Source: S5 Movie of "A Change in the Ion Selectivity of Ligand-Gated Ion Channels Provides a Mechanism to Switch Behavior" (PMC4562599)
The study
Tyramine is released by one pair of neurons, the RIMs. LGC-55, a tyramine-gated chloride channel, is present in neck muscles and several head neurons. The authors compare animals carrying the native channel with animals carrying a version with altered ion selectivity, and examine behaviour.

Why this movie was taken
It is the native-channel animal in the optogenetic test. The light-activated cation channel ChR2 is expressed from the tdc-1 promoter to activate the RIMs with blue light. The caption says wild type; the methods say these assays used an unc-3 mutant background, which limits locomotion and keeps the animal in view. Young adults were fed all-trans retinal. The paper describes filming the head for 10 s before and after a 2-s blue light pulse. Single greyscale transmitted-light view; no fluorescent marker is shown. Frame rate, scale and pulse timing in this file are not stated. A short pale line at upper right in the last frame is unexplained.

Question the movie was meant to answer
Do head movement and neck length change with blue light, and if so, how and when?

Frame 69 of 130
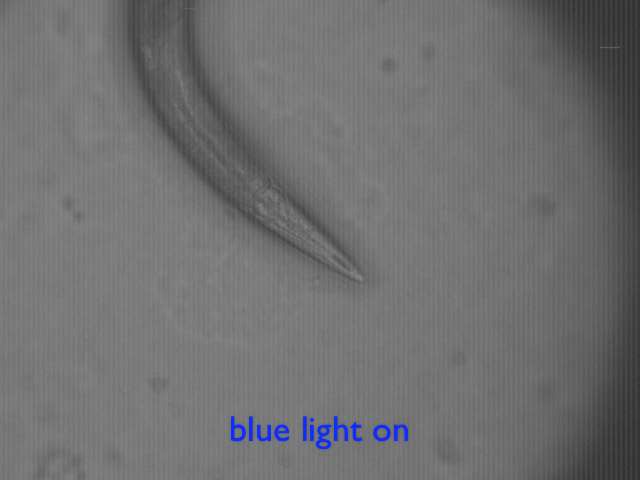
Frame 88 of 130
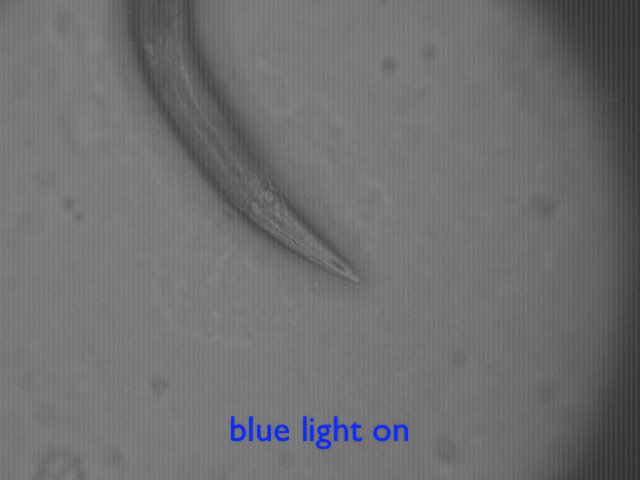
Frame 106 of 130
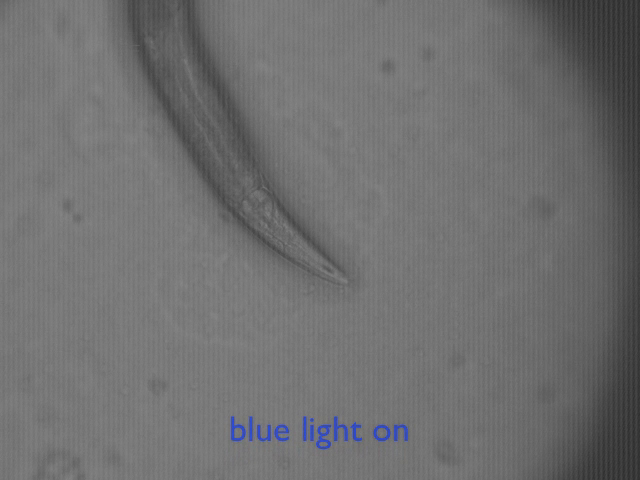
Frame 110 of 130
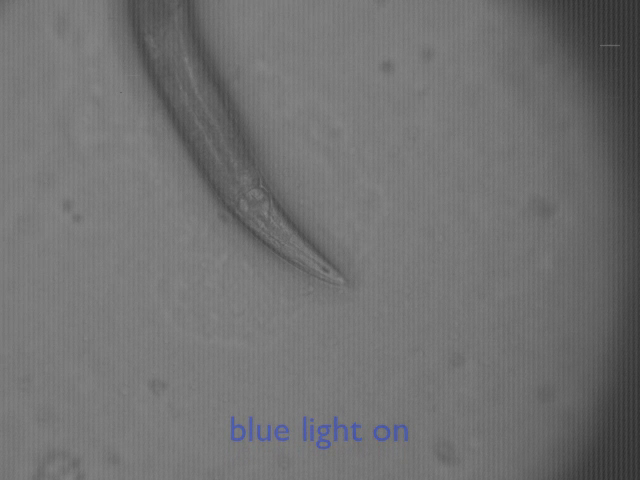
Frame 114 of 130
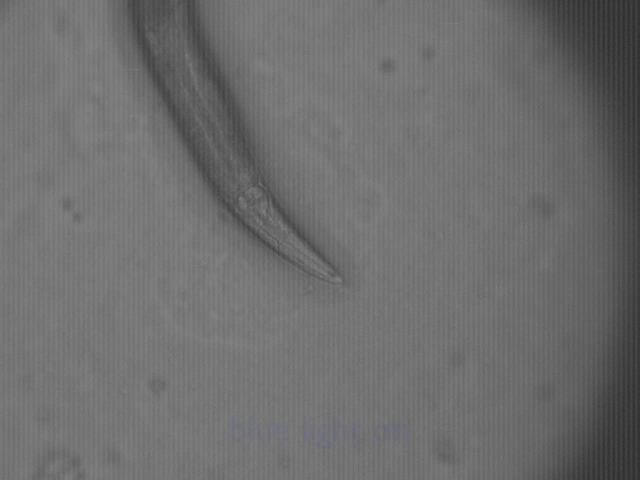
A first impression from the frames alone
A delayed backward withdrawal starts under the light while the head stays arrested, despite the unc-3 background. Seen: after frame 69 the internal marks in the body move tailward first, then the terminal-bulb region and nose draw back, with bulb-to-nose spacing kept. The debris stays nearly still. Established: RIM activation and tyramine promote or prolong reversals through LGC-55 in AVB (PMC8570696), and unc-3 impairs the ventral cord motor neurons. Inference: RIM drive may still produce a weak, slow reversal with a largely disabled motor cord. It starts well after the head arrest, so it could be a second, slower arm of the same signal. Passive slipping or body-wall relaxation could look the same.

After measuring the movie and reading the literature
Weak delayed backing under blue light
Partway through a blue-light pulse, the visible front of one nearly immobile worm slides slowly backward, and a second worm with the sign-switched receptor also slides back for a while, so this may be the already known RIM-driven reversal showing weakly, but the controls that would prove it are missing.

The tests that would tie this movement to RIM or tyramine (no retinal, tdc-1, lgc-55, whole-body unc-3 films) cannot be run with these files. What follows is one native-channel animal and one cation animal.

The backing itself is real in the native-channel animal. Background brightness shows the lamp on from frame 24 to about 113. Before light, rear body marks do not move tailward (-0.06 px per frame). They creep by about 3 px while the head straightens and stops, then from about frames 73-80 move at 0.26 to 0.40 px per frame. By frame 118 tracked parts, nose included, have gone 11 to 18 px tailward, against a worst debris disagreement of 1.1 px, while neck length changes by 2%. If the pulse was 2 s, the delay is about 1.1 s (inference).

Several measurements count against a simple withdrawal. The front swings sideways by up to 19 px, and the body bend was already flattening before the backing. The bulb had earlier moved about 23 px headward, so its backing only partly undoes that; only the rear marks end clearly behind their start. The lead of body over head is weak and not cleanly ordered. The slide does not change when the light goes off.

The likeliest cause is a weak reversal evoked by RIM depolarisation. The same promoter drives reversals in free worms (PMC8570696), and unc-3(e151) worms make few, not zero, body movements (PMC3614513). I give this 45%; chance movement and bend relaxation share most of the rest, and native light avoidance is not excluded.

The narrower claim, a slower second arm through LGC-55 on AVB, is not supported. In S6, with the channel excitatory, two marks also slide tailward 14 and 17 px between frames 61 and 80. That is 1 of 1, and it is a transient: they moved forward at light onset and forward again by about 4 px after frame 80. Published RIM-evoked reversal frequency also does not depend on tdc-1. This weakens the claim without refuting it.

The paper plots only neck length for this experiment (Fig 6D) and backward bends only after touch (Fig 6C). It used unc-3 to prevent backing; in this one movie, prevention looks incomplete. What is new is at most a weak instance of a known effect in a background meant to remove it.

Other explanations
1. Spontaneous slow movement coinciding with the pulse, about 25%. For: one animal, short baseline, residual movement known in unc-3, no change at light-off, S6 moves both ways. Against: both optogenetic movies back in the later half of a similar light period (2 of 2).
2. Straightening or relaxation of the body bend, dragging or swinging the front, about 20%. For: bend straightening starts before the backing, 17 degree rotation behind the bulb, 19 px sideways nose shift. Against: straightening at fixed length should push nose and rear marks apart, as it did before frame 69; after 69 both go tailward and path length is constant.
3. Native blue-light avoidance through LITE-1, about 8%. For: the listed strain carries no lite-1 mutation. Against: the paper reports no response without retinal, but for the neck, not for backing. Untested.
4. Drift, focus or repeated-frame artefact, about 2%. Against: 10-18 px against 1.1 px worst debris disagreement.

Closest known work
Nearest, opened (passages): PMC8570696. Same: tdc-1-promoter light activation of RIM drives reversals. Frequency is unaffected by loss of tdc-1 or RIM glutamate, and reduced by RIM gap-junction knockdown during global search; speed is reduced by both. Differs: freely moving, not unc-3, whole animals. What is left as new: only that backing may persist weakly in unc-3.
Opened: PMC4562599 (source): touch and exogenous-tyramine backing through LGC-55. PMC3614513 (passages): unc-3(e151) animals make few body movements and have normal head movements. PMC5780044 (passages): A motor neurons drive backward rhythm; no unc-3 animals found in the passages.
Not opened (title and opening only): PMC8932558 (RIM FLP-18 and tyramine in escape); PMC12776094 (AS motor neurons partly retain identity without unc-3), a possible route by inference.
No paper found on RIM-evoked backing in unc-3 in my searches.

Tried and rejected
Caption fade as light timing: replaced by background brightness. Drift: rejected by three debris tracks. Neck shortening as the cause of nose withdrawal: rejected, 2%. Nose at 121-129: tracker jump, discarded. First S6 tracks were off the feature; re-seeded; the dot's segment before frame 24 is also rejected because its correlation fell to 0.3-0.4 at frame 20. Threshold body outline changed with light level and was not used. A clean body-first sequence: not kept, see (d). Absolute speed not given: frame rate and scale unknown. Correction to the first version: S6 slide values now quoted directly from a check, with the later forward return.

